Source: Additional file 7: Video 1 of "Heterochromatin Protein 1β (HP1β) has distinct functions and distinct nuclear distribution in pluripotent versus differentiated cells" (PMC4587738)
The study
The authors compare the roles of HP1 proteins, which can bind the histone marks H3K9me2/me3, in pluripotent mouse embryonic stem cells and in differentiated cells, using knockout cells, expression profiling, chromatin assays and microscopy.

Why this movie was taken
To follow HP1β in living cells, avoiding possible artefacts of fixation or overexpression. The mouse embryonic stem cells carry mCherry fused to the endogenous HP1β, so red shows HP1β at its natural expression. They are not knockouts. Differentiation is induced with 1 µM retinoic acid for 40 h. Single panel, one red channel, spinning disk confocal time lapse; 240 frames, 512 by 512 pixels. The clock at upper right (h:min:s) runs from about 0 to 39 h 50 min, which works out at about 10 min per frame. No scale bar is visible in the frames supplied, and the parental stem cell line is not stated.

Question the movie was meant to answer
Does the distribution of HP1β within the cells change during retinoic acid treatment, and if so how and when?

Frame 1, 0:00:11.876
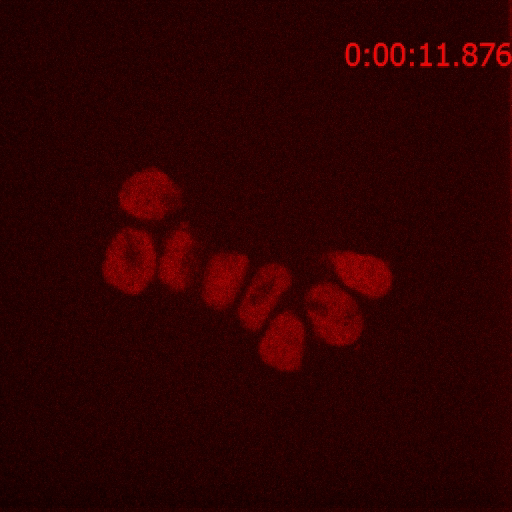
These mouse embryonic stem cells are keeping HP1β in their nuclei but spreading it almost evenly through the nucleoplasm. HP1β is a small adaptor: its chromodomain binds H3K9me2/me3, and its chromoshadow domain dimerises and recruits partner proteins. In many differentiated mouse cells, HP1 proteins concentrate at chromocentres, the clusters of H3K9me3-rich pericentromeric satellite DNA, while exchanging with a soluble pool within seconds to minutes. The pattern therefore reports the balance between chromatin-bound and freely mobile protein.

Here eight neighbouring nuclei, probably one small colony, carry endogenous mCherry-HP1β at broadly similar levels, with little signal in the cytoplasm. None shows the distinct bright foci expected if HP1β were strongly enriched at chromocentres, although weak enrichment could be lost in the noise of a single optical section. Several nuclei contain darker, irregular regions that exclude the protein, most likely nucleoli. All eight appear to be in interphase, as none shows condensed chromosomes.

Retinoic acid activates nuclear receptors that switch on differentiation genes and help shut down the pluripotency programme. The experiment asks whether HP1β redistributes as the cells leave pluripotency, and when. This frame gives the starting point: diffuse, nuclear and without obvious foci.

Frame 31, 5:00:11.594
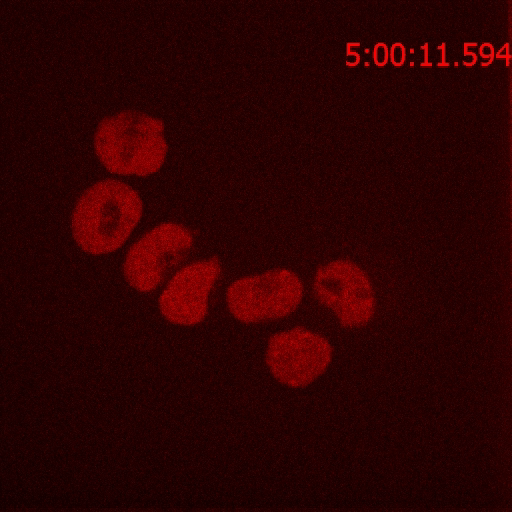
HP1β remains dispersed through the nucleoplasm after five hours, so retinoic acid has not yet produced a visible shift toward chromocentres. Receptor-driven transcription can begin within hours, but rebuilding heterochromatin probably takes longer and may require cell division. The nucleoli still exclude HP1β, and no nucleus has gained lasting bright foci.

The nuclei grow, their median cross-section rising by about half by 4:30, clearest in the two at the upper end of the colony. Interphase growth toward G2 would explain this, though flattening could contribute. Because mCherry-HP1β does not dim as the profiles widen, its concentration appears to be maintained. The nuclei also turn and change outline as the cells shift and the chain spreads, which fits motile cells.

The cell at the far end is the first to enter mitosis. Its lobed nucleus is sharply bounded at 4:40, but at 4:50 HP1β is about half as bright and evenly fills an angular, cell-like outline without a nucleolar shadow. That is expected when the nuclear envelope opens and HP1β, released from the chromosomes, spreads through the cell. Only haze remains by 5:00, probably because the cell has moved out of the optical section, so seven nuclei are visible.

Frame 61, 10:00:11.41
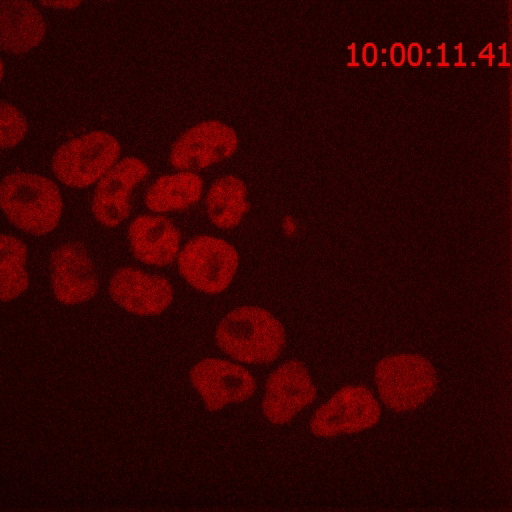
The colony goes through a wave of division under retinoic acid, and HP1β returns to a dispersed nuclear pattern each time. After the far-end cell, the uppermost one becomes a dim, nearly uniform area without nucleolar shadows at 5:10. Others follow at 5:50, two at 6:20, and more near 7:20, 7:30 and 8:20, so probably all eight starting cells divide within about four hours. Their outlines are angular at first and later round, as expected when HP1β released at envelope breakdown fills a cell that then rounds up. Aurora B is known to drive this release by phosphorylating H3S10 beside H3K9me3 (PMC5852645). Small, bright nuclei follow: one near the far-end cell by 5:30, about 40 min after its release, and two beside the 5:50 disc's position by 6:40, as expected of daughters that have re-imported HP1β.

About twenty nuclei are now at least partly visible, against seven before; division contributes, but others enter from the side, so this is not a growth rate. Many show one to three sharply bounded nucleolar exclusions. HP1β is slightly mottled between them, without lasting bright foci, so passing through mitosis has not by itself produced obvious chromocentre enrichment by ten hours.

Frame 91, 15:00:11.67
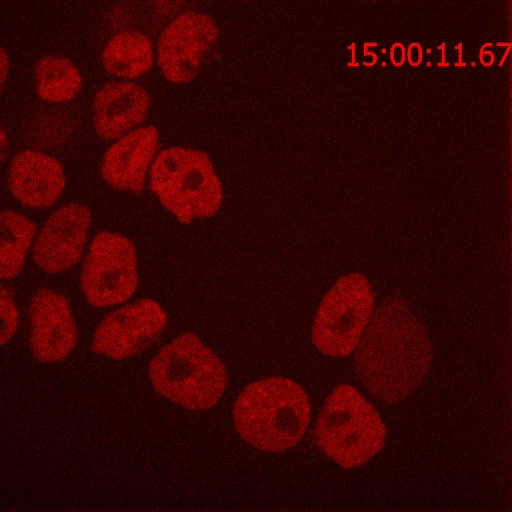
The cells keep cycling under retinoic acid, and one at the free end of the colony now gives the clearest view yet of HP1β being released at division. Its nucleus broadened over several hours, as expected of growth toward G2, and was still sharply bounded at 14:50. Ten minutes later HP1β fills a larger, dimmer oval beside an interphase neighbour, most likely the whole mitotic cell after its nuclear envelope opened. Release therefore takes no more than one frame interval. Two cells in the main group probably do the same: one is a uniform disc at 14:20 to 14:30 and another by 14:50. These come about nine to ten hours after the first wave began, so a second round of division is probably starting.

In interphase nuclei HP1β remains mostly dispersed around sharply excluded nucleoli. From about 13:20 a few nuclei show small, slightly brighter spots. These could be early enrichment at chromocentres, but they are weak, inconsistent between frames and close to the noise, so I would not yet call it redistribution.

The cells also rearrange, the main group and the end of the chain drawing apart into an arc, which fits continued motility.

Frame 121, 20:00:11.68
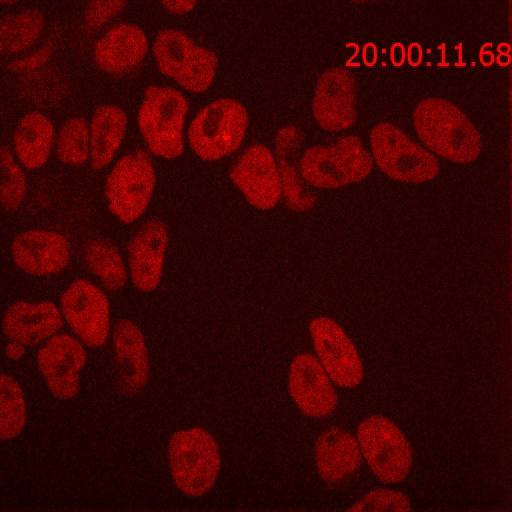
A second wave of division runs through the colony, and HP1β then begins to gather into local foci in some nuclei, although most of it stays dispersed. Between 15:20 and 16:30 at least seven cells become dim, uniform discs, and small, bright nuclei replace many of them by 17:00. This is about ten hours after the first wave, so retinoic acid has not yet stopped the cycle.

The large nucleus with two nucleoli shows the sequence best. It is compact and indented at 16:10, a smooth disc at 16:20 to 16:30, and by 16:50 a small, bright nucleus lies at its place, probably a daughter that has re-imported HP1β about 30 min after release. This nucleus enlarges, and by 19:00 to 20:00 it carries one or two foci beside its nucleolus. Chromocentres often lie against nucleoli, so HP1β is probably accumulating on pericentromeric H3K9me3, although no DNA or histone mark is shown.

By 18:20 several nuclei carry one to three foci. Chromatin reassembly after mitosis could help HP1β redistribute, but a large interphase nucleus already shows a spot at 15:50, so recent division may not be required. The change is uneven: many nuclei still lack clear foci, and section depth affects which are seen.

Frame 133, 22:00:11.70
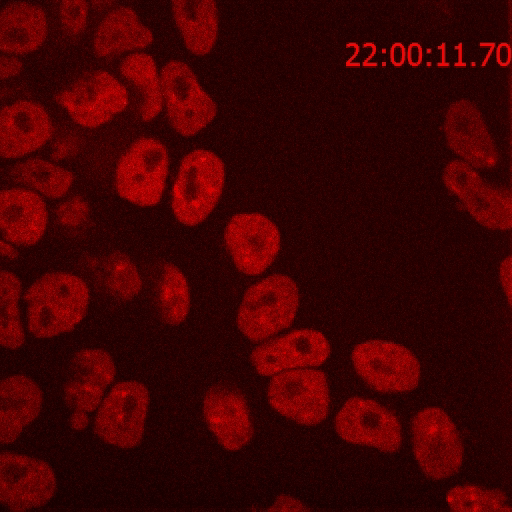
HP1β foci are proving durable in at least some nuclei, although most of the protein is still dispersed. The nucleus noted for its focus beside the nucleolus turns and lengthens over these two hours. Its spots weaken around 20:40 to 21:00, then show clearly again beside the nucleolus and near the nuclear edge by 22:00. A nucleus at the lower end of the group also seems to keep its focus. Individual HP1 molecules exchange within seconds to minutes elsewhere, so lasting foci probably mark stable binding sites such as chromocentres; the fading may be tilt through the optical section. Other nuclei remain mottled or nearly even, so the change is still partial.

The cells keep migrating: the chain parts after 20:20, and its inner cells move over to join the lower group by about 21:40. A small HP1β-positive body accompanies one lobed nucleus, perhaps a micronucleus or a nuclear bleb. No clear mitotic disc appears.

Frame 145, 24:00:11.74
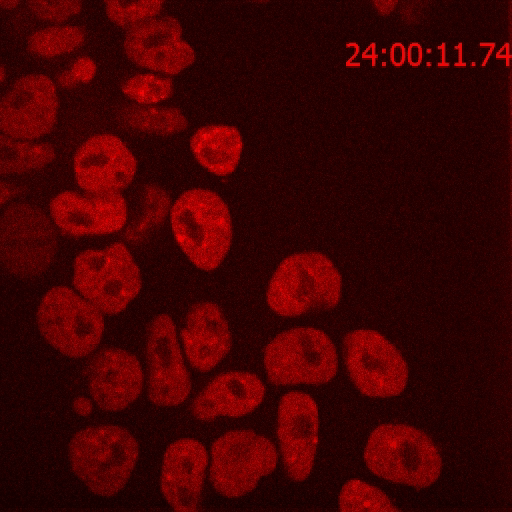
A dividing cell now shows HP1β being released and reconcentrated. The nucleus with two nucleoli beside the elongated, focus-bearing one is intact at 22:00, but by 22:10 HP1β spreads dimly beyond it, and at 22:20 it forms a uniform disc, as expected when the envelope opens and the mitotic cell rounds up. The disc fades from 22:40, probably by leaving focus, and by 23:10 two small, bright nuclei lie nearby, probably its daughters. Both carry several HP1β foci, still visible at 24:00 as they enlarge, whereas the mother looked mostly even.

This supports mitotic exit as a time when HP1β reloads onto heterochromatin. Newly formed nuclei are compact, though, so crowded chromatin and concentrated protein could exaggerate the foci; whether they last will tell. The elongated neighbour keeps its perinucleolar foci without dividing, so other routes remain possible, and many nuclei stay diffuse.

A large dim disc inside the colony, cut by the limit of the view at 23:50 to 24:00, is probably another mitosis. The small HP1β body now sits clearly apart from its nucleus, favouring a micronucleus over a bleb.

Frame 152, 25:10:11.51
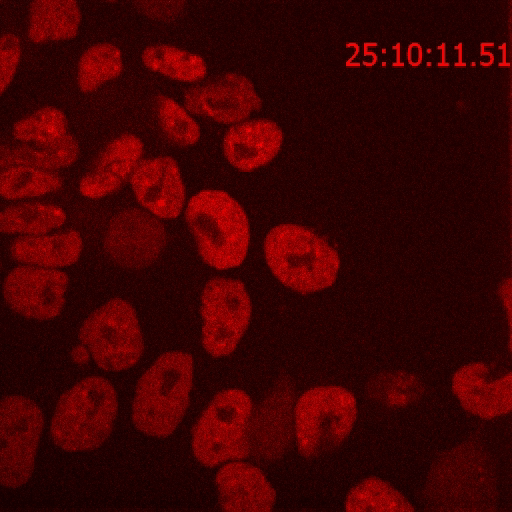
HP1β foci are outlasting the compact phase after division in at least one nucleus, while other cells release the protein as they enter mitosis. The probable daughter nearest the colony's free edge enlarges around a clear nucleolus, its foci brightest near 24:40 and weaker but still present at 25:10. Crowding in a small nucleus therefore seems unlikely to be the whole explanation. A nearby nucleus keeps a strong focus as it rounds up, bends and straightens, as expected of protein held on a stable chromatin domain.

Mitotic entry is abrupt. An evenly labelled nucleus with two nucleoli becomes indented at 25:00, and by 25:10 a uniform dim disc occupies its place. Two lower nuclei give way to dim areas in the same interval, and another did so by 24:50; a small, spotted nucleus near that last site at 25:10 may be a daughter re-forming.

Redistribution remains uneven: foci in the elongated neighbour have faded, through turnover or tilt, and many interphase nuclei stay nearly diffuse.

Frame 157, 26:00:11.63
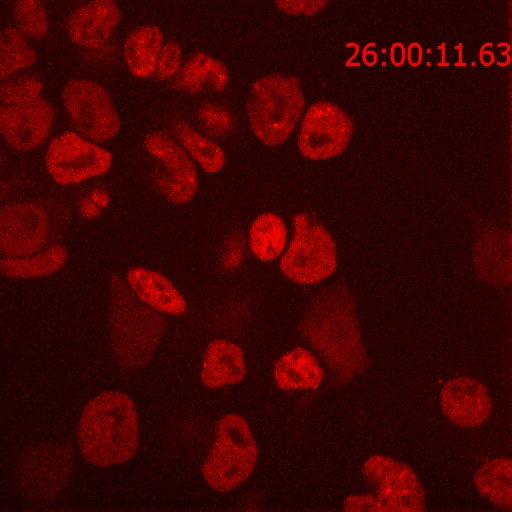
The elongated nucleus followed for its perinucleolar foci now divides, and it shows how quickly HP1β is released and recovered. Its foci had faded by 25:10, while the nucleus was still sharply bounded. By 25:20 it has dimmed, lost its nucleolar shadow and gained a fainter halo, probably HP1β leaking through an opening envelope. The fading may therefore have been release from heterochromatin just before mitosis, although turning through the section could look the same. A uniform disc persists to 25:40, denting its interphase neighbour. By 25:50 a compact, bright nucleus occupies its place, probably a daughter that has re-imported HP1β, so release to reloading takes about 30 min. This cell itself re-formed near 16:50, which makes its cycle roughly eight and a half hours.

Two more nuclei, including the one with the micronucleus, are sharply bounded at 25:50 but replaced by 26:00 with dim, angular, cell-sized areas, as expected if HP1β fills cells that have not yet rounded.

Small, probably newborn nuclei again show bright patches. The far one re-formed around 25:10 enlarges, and its foci weaken by 26:00. Compaction therefore probably exaggerates early foci, although interphase nuclei at the lower edge also carry distinct ones.

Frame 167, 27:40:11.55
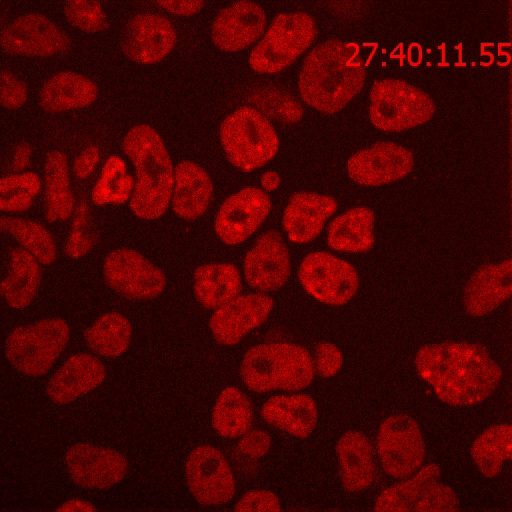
HP1β is now concentrating at many sites in some nuclei, and these sites persist through interphase. The strongest example is a large nucleus at the free edge. Its foci are distinct by 26:20 to 26:40, stand out at 27:10 to 27:20 and remain at 27:40, while it moves away from the group and changes shape. A dozen or so spots lasting over an hour fits HP1β held at several chromocentres.

A paler nucleus near the upper edge keeps its focus beside the nucleolus throughout. Its neighbour, fairly even at 26:30, shows several foci from 26:50 without visibly dividing. This supports an interphase route, though tilt through the section could contribute.

Division continues too: the indented nucleus beside the compact one gives way to a dim disc by 26:20, and further discs appear lower in the colony at 26:40 and 26:50. The compact nucleus now has a similar partner at 26:10, so the two are probably the daughters of the cell that released HP1β at 25:20. One of them elongates, becomes knobbly at one end by 26:50 and has a separate small HP1β body at that end from 27:10. The body is probably a micronucleus left by that division, or a bleb pinched off soon after. Many nuclei remain nearly diffuse, so redistribution is still unsynchronised.

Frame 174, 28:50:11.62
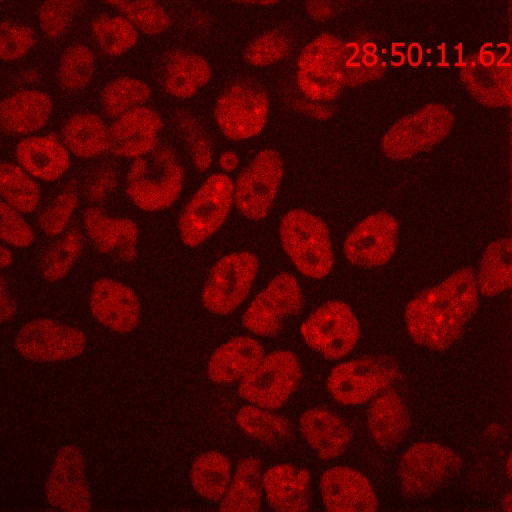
HP1β is staying locked onto discrete sites while the nuclei around them deform, which favours stable chromatin domains over passing accumulations. The many-focus nucleus at the free edge draws out into a teardrop by 28:00 to 28:20, then broadens again. Its bright spots survive throughout, now for more than two and a half hours in interphase, as expected if HP1β keeps rebinding the same chromocentres. The elongated nucleus beside the small HP1β body likewise keeps foci on both sides of its nucleolus as it stretches and shortens, and a nucleus in the lower group shows clear perinucleolar foci by 28:40.

The small body travels with that elongated nucleus and retains HP1β, so if it is a micronucleus, its envelope probably remains intact.

A large nucleus nearby rounds up, then becomes deeply indented by 28:50. Neighbour pressure, migration or approaching mitosis could explain this; no clear mitotic disc appears. Many nuclei remain mostly diffuse, so redistribution is still partial.

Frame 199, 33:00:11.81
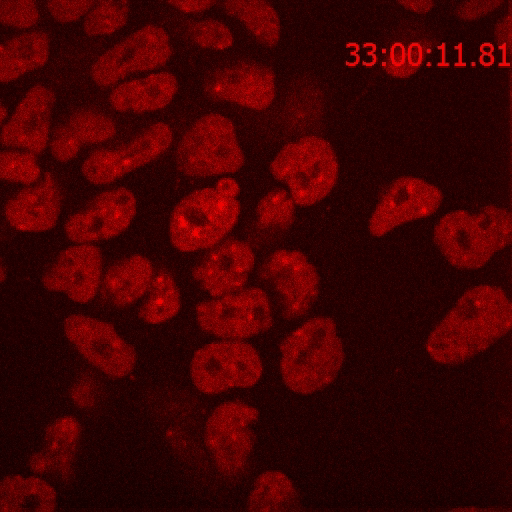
HP1β remains concentrated at the same sites for hours in interphase, and more of the nuclei in view now carry foci. The nucleus accompanied by the small HP1β body is the best evidence: it broadens from elongated to nearly round between 28:50 and 31:40, yet keeps bright foci on opposite sides of its nucleolus through 33:00, without visibly dividing. Over four hours, far longer than HP1 residence times measured elsewhere, this implies continual rebinding to a stable domain, probably perinucleolar chromocentres. The small body stays beside it and still holds HP1β, so a micronucleus remains the likeliest reading.

Foci also spread through the colony. About 40% of nuclear sections between 31:00 and 33:00 carry a focus stronger than nearly all seen in the first five hours, against about 19% near 28:00, though cells move in and out of view, so this is not a conversion rate. The many-focus nucleus leaves the field by 29:20 with its foci intact. Another, emerging from beneath its neighbours at 29:20, becomes strongly spotted by 31:40 and weaker by 33:00; tilt or partial release could explain that.

The deeply indented nucleus gives way to a round, dim disc at 29:00, so its indentation preceded mitosis, and two compact, bright nuclei near that site at 29:50 may be its daughters. No other clear disc appears, and many nuclei remain nearly diffuse.

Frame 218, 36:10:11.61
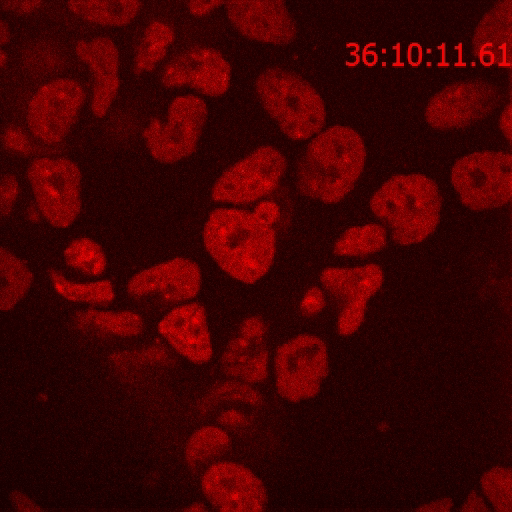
HP1β foci hold in the best-followed nucleus, while fewer of the nuclei in view carry strong ones and division resumes. The nucleus beside the small HP1β body keeps its perinucleolar foci as it broadens. They are strong through 35:10 and weaker but still clear on both sides of the nucleolus at 36:10, over seven hours after they were first followed there. The body travels with it and often looks like a ring around a darker centre, so its HP1β-poor core may be a small nucleolus, if this is a micronucleus.

Across the field, nuclear sections with strong foci fall from nearly half around 33:30 to about a fifth after 35:00. Release before mitosis would contribute, because division is visible again: a large nucleus with two nucleoli loses its shadows by 35:40, HP1β fills a dim cell at 35:50 and two separate dim discs at 36:00, and compact, bright nuclei lie there by 36:10. HP1β thus stays dispersed until the daughters part and reloads within about 20 min.

The strongest clustering is in a compact neighbour, with a dozen or so foci at 35:10, probably many chromocentres. It narrows and dims to haze by 36:10, probably by leaving focus. Several nuclei become crescent-shaped or lobed, probably through migration and crowding, and many still hold mostly dispersed HP1β.

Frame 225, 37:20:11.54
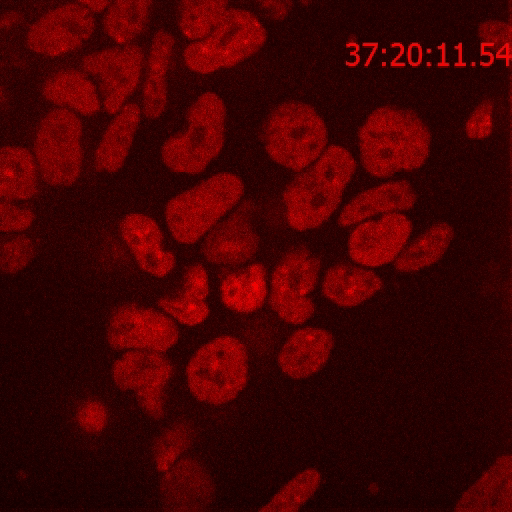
HP1β leaves its foci just before it is released from the whole nucleus, in the cell followed for its perinucleolar foci. Two foci are still clear at 36:20; they fade by 36:30 and the nucleus is even at 36:40, while it stays sharply bounded with the small HP1β body beside it. At 36:50 a dim, angular, cell-sized area has replaced the nucleus, and the body can no longer be distinguished. A micronucleus losing its envelope along with the main nucleus would explain this. The loss of foci 10 to 20 min before the envelope opens fits release by Aurora B, whose H3S10 phosphorylation is known to begin at pericentromeric heterochromatin in G2 (PMC5852645). Rotation through the section is less likely, because the nucleolus stays in view. The cell rounds to a disc by 37:10 and shrinks to a dim, angular patch by 37:20, too blurred to show whether nuclei are re-forming.

Two lower nuclei also become dim discs, by 36:20 and 36:40. A compact, bright nucleus of uncertain parentage appears by 37:00 and enlarges with HP1β patches by 37:20, as expected of a newborn. Some interphase nuclei keep foci, but many remain nearly even.

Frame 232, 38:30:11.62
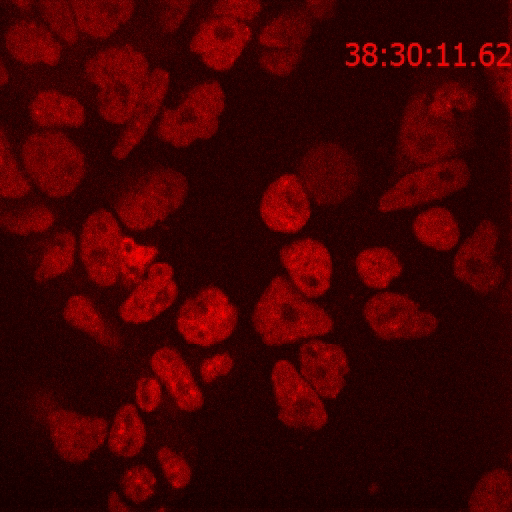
HP1β reloads after mitosis in several cells, and the newborn nuclei keep enriched regions as they expand. The cell previously followed for its perinucleolar foci probably divides: two compact, bright nuclei flank its former site at 37:30, about 40 min after HP1β filled the cell. One has a small HP1β-positive body attached, ringed around a darker centre and still beside it at 38:30. The micronucleus may therefore have re-formed in one daughter, although lobing of the new nucleus could look similar. The other daughter enlarges around a nucleolus and keeps brighter patches.

The newborn seen at 37:00 also enlarges and remains faintly patchy at 38:30, so compaction alone is an unlikely explanation there. An evenly labelled neighbour becomes a dim, cell-sized area by 37:40; two small nuclei lie near its site by 38:30, so this division takes somewhat longer.

Two more cells become discs by 38:10 and 38:20, and a large nucleus near the upper free edge dims by 38:30, probably as it enters mitosis. So many divisions within about two hours suggest a loosely synchronous round, as expected if these cells descend from a few founders. One bright nucleus turns angular and dense by 38:30, perhaps squeezed or dying. Many interphase nuclei remain mostly diffuse.

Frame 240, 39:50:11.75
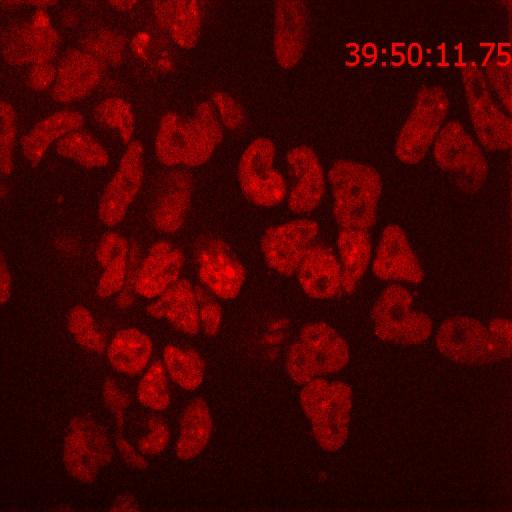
HP1β ends the recording focal in some nuclei but still largely dispersed in others, so 40 h of retinoic acid gives a gradual, unsynchronised redistribution. The large round nucleus in the main group shows the clearest late gain, and it is the newborn first seen at 37:00. Only faintly patchy at 38:30, it gains distinct spots from 39:00, including some beside its nucleoli, and by 39:40 to 39:50 it carries several bright foci as it elongates. HP1β therefore concentrates here two to three hours after division, well after the nucleus has expanded, which points to early interphase rather than mitotic compaction. Its edge blurs at the end, so tilt may contribute to the last step.

Strong foci are present in about one nuclear section in six, far fewer than at 33:30, and division is frequent, so many nuclei may be between release and reloading.

Mitotic release continues too. The even, angular nucleus nearby is intact at 39:20, blurred at 39:30 and haze by 39:40; at 39:50 faint parallel bars lie there, possibly HP1β reloading onto separating chromosomes, though fragments would look similar. Two large dim discs near the upper edge, seen at 39:10 and 39:20, are gone by 39:40.

The ringed HP1β body stands clear of its nucleus at 39:00, favouring a re-formed micronucleus over the lobing considered earlier. Crescent nuclei bending around neighbours fit crowding.

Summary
HP1β shuttles between a mobile nucleoplasmic pool and chromatin marked by H3K9me2/me3, so its pattern reports how much is held at concentrated binding sites. At 0:00 it is nearly even in all eight nuclei, excluded only from probable nucleoli, and it remains so at 5 and 10 h. Faint spots appear from about 13:20 and convincing foci in some nuclei between 15:50 and 20:00. Strong foci, brighter than nearly all seen in the first five hours, are in about 1% of nuclear sections before 10 h, 6% at 15 to 20 h and nearly half around 33:30, then about one in six by the end. Single nuclei keep their foci for hours, in one case from about 28:50 to 36:20, implying continual rebinding to stable domains, probably chromocentres.

The cells keep dividing and migrating. Waves of division begin near 4:50, 14:20, 24:00 and 35:40, roughly a cell cycle of nine to eleven hours. At mitosis HP1β spreads through the cell as a dim area or disc, then refills small nuclei after about 30 to 40 min (16:20 to 16:50, 25:20 to 25:50, 36:50 to 37:30). One lineage can be followed, with some uncertainty, through all three of these divisions. In it the perinucleolar foci fade before the envelope opens at 25:20 and 36:50 and form again in the next interphase. Late nuclei are often crescent-shaped or lobed, probably from crowding.

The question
Yes, partly answered: HP1β shifts from diffuse to more focal, gradually and without synchrony. The 0:00 frame shows the diffuse start, 20:00 the first convincing foci, 26:00 and 33:00 clearer and more numerous ones, and 39:50 the mixed end state. Onset is roughly 15 to 20 h, clustering is greatest near 30 to 34 h, and most HP1β remains dispersed throughout. The later drop coincides with renewed division, so it need not mean that differentiation reverses.

The movie cannot show that retinoic acid causes the change, because no untreated cells are shown, nor that foci are chromocentres, because DNA and H3K9me3 are unlabelled. A single optical section, moving cells and entry from outside the field prevent a reliable count of converted nuclei.

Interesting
1. A small HP1β-positive body appears beside one nucleus by 27:10, about an hour and a half after that cell was born, is lost when the cell enters mitosis at 36:50, and a similar body lies beside a probable daughter from 37:30. It could be a micronucleus that re-forms after mitosis; in HeLa cells most micronuclei persist through the following cycle (PMC7502055). I am moderately confident of a micronucleus, less of its inheritance. Live DNA, lamin and centromere markers would test this.

2. Foci in the best-followed nucleus vanish 10 to 20 min before its envelope opens (36:20 to 36:50), and a newborn gains distinct foci only two to three hours after division (37:00 to 39:50). Clustering may therefore be reset each cycle and rebuilt in interphase. Confidence is moderate for the loss and low to moderate for the rebuilding. A cell-cycle reporter, three-dimensional tracking and an Aurora B inhibitor would test it.

3. Neighbouring nuclei differ strongly in HP1β clustering, clearest at 33:00 and 39:50. This could reflect cell-cycle stage or unequal exit from pluripotency. I am confident of the variation, not its cause. A pluripotency reporter with a cell-cycle reporter would separate these.

